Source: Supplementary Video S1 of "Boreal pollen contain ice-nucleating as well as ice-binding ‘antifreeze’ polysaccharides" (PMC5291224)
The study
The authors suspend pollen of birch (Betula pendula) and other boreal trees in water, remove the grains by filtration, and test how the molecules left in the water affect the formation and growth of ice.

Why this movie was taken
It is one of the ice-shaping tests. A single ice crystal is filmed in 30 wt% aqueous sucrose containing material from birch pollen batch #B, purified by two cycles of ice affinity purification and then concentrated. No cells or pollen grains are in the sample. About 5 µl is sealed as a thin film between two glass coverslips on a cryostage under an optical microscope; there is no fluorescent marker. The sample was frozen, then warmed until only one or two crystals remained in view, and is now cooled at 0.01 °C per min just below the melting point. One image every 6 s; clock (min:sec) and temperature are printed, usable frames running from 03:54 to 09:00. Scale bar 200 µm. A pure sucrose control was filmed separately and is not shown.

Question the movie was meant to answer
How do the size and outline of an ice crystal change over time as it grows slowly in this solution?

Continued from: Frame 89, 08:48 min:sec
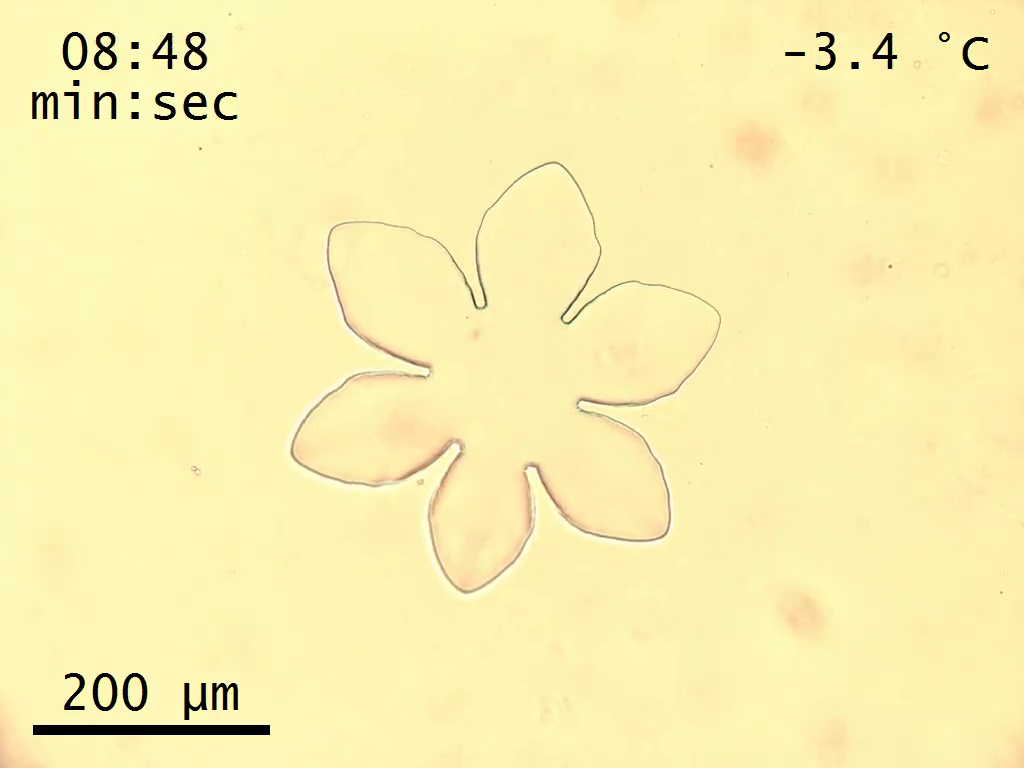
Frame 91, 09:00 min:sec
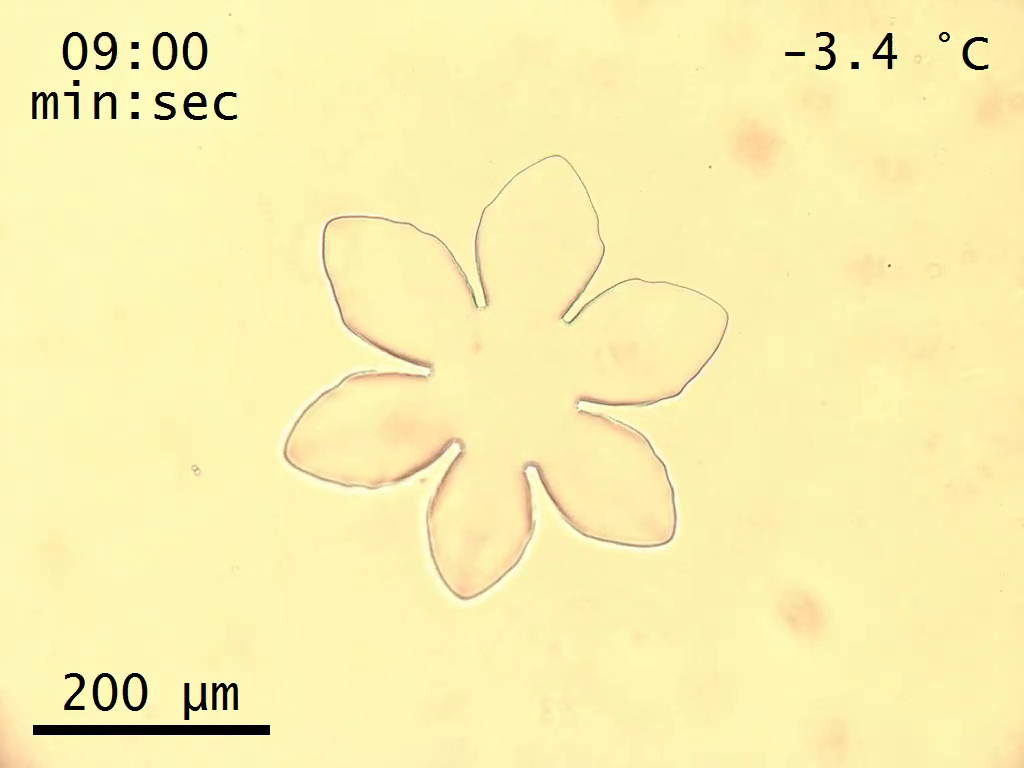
The crystal ends the movie still extending all six lobes. Each tip adds about 5–8 µm of ice in 12 s (mean about 0.54 µm/s, unchanged within error), taking the flower to about 392 µm tip to tip, while the notch floors stay stalled in pockets about 127 µm deep.

Lobe flanks continue to roughen as small shoulder bumps stand out on several lobes. One advances about 2–3 µm beside a slightly deeper concavity, which probably marks early diffusion-driven side-branching, though no true branch forms.

Since 03:54 the crystal has nearly tripled in span and its tips have sped up from about 0.3 µm/s, so the pollen molecules clearly do not arrest growth under this cooling. The crystal neither rounds into a disc nor settles into a hexagon. Growth hindered at certain orientations by adsorbed molecules, acting with trapped sucrose, fits this persistent petal shape, but separating the two needs the sucrose control.

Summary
Water joins an ice crystal's lattice while sucrose is rejected into the liquid, so growth depends on how fast sucrose escapes and on any pollen molecules adsorbed to the ice. At 03:54 the crystal was already a six-lobed flower, probably viewed down its c-axis, about 135 µm tip to tip. It never stopped growing: the span reached about 220 µm at 06:00, 272 µm at 07:00 and 392 µm at 09:00. Tip speed climbed gradually from about 0.3 to over 0.5 µm/s, probably because slow cooling deepened the undercooling. The display fits this: the share of −3.4 °C readings rose from about 70% up to 06:42 to nearly 90% afterwards.

The notch floors advanced at first, slowed after 06:00 and nearly stalled from about 07:00, leaving pockets about 127 µm deep. Trapped sucrose, adsorbed pollen molecules or both could explain this. The lobes widened into petals, mainly in their outer parts, and small shoulder bumps grew from about 08:12. Particles passing across the outline showed that the ice does not fill the film, so it is probably a plate.

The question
From 03:54 the crystal nearly tripled in span while its outline changed from a blunt star to angular lobes (06:00) and then long petals separated by deep, narrow pockets (08:24, 09:00). Its growth was not arrested. Earlier frames of the same file show how the lobes formed: a small crystal about 11 µm across at 00:00 became a hexagon with nearly flat sides and rounded corners, about 46–61 µm across at 00:54–01:24. Its sides then caved in (by 01:54) while its corners grew out as the six lobes.

The movie therefore answers clearly how size and outline change, but only partly whether the pollen material causes the shape. Without a binder, ice in water or dilute buffer grows as a disc (PMC4882034), and an ice-binding polymer gives flower-shaped crystals with pits where ice does not grow (PMC10265654). The flat-sided hexagon and stalled notches fit such face-selective binding. However, ice's own weak sixfold anisotropy during diffusion-limited growth can also make lobes, and the late bumps look like early side-branching. The sucrose control, at matched undercooling, is needed.

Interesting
1. The crystal slowly rotates. Tips and notches turn clockwise together by about 7° between 03:54 and 09:00, including while the notch floors are stalled, and the notch ring shifts by roughly 7 µm relative to debris that stays put. Lopsided lobe growth would not turn stalled notches, so I am fairly confident the whole crystal moves and is not frozen fast to the glass. Tracking notches and particles together would test whether flow drives it.

2. The notches stall while the tips speed up, and they lie where the early hexagon's sides were. Trapped sucrose and binding to those faces could each cause this, and I cannot rank them from this movie. Interferometry could map sucrose in the pockets, and fluorescently labelled pollen material could show whether it accumulates there.

3. Particles drift inward although freezing expands water. Dense, sucrose-rich liquid sinking around the ice might draw in fresher solution and speed the tips. I am unsure, because the drift is uneven: about 1 µm/s or more on one side, a few tenths or less elsewhere for most. Repeating with thinner films and tracer beads at several depths would test it.

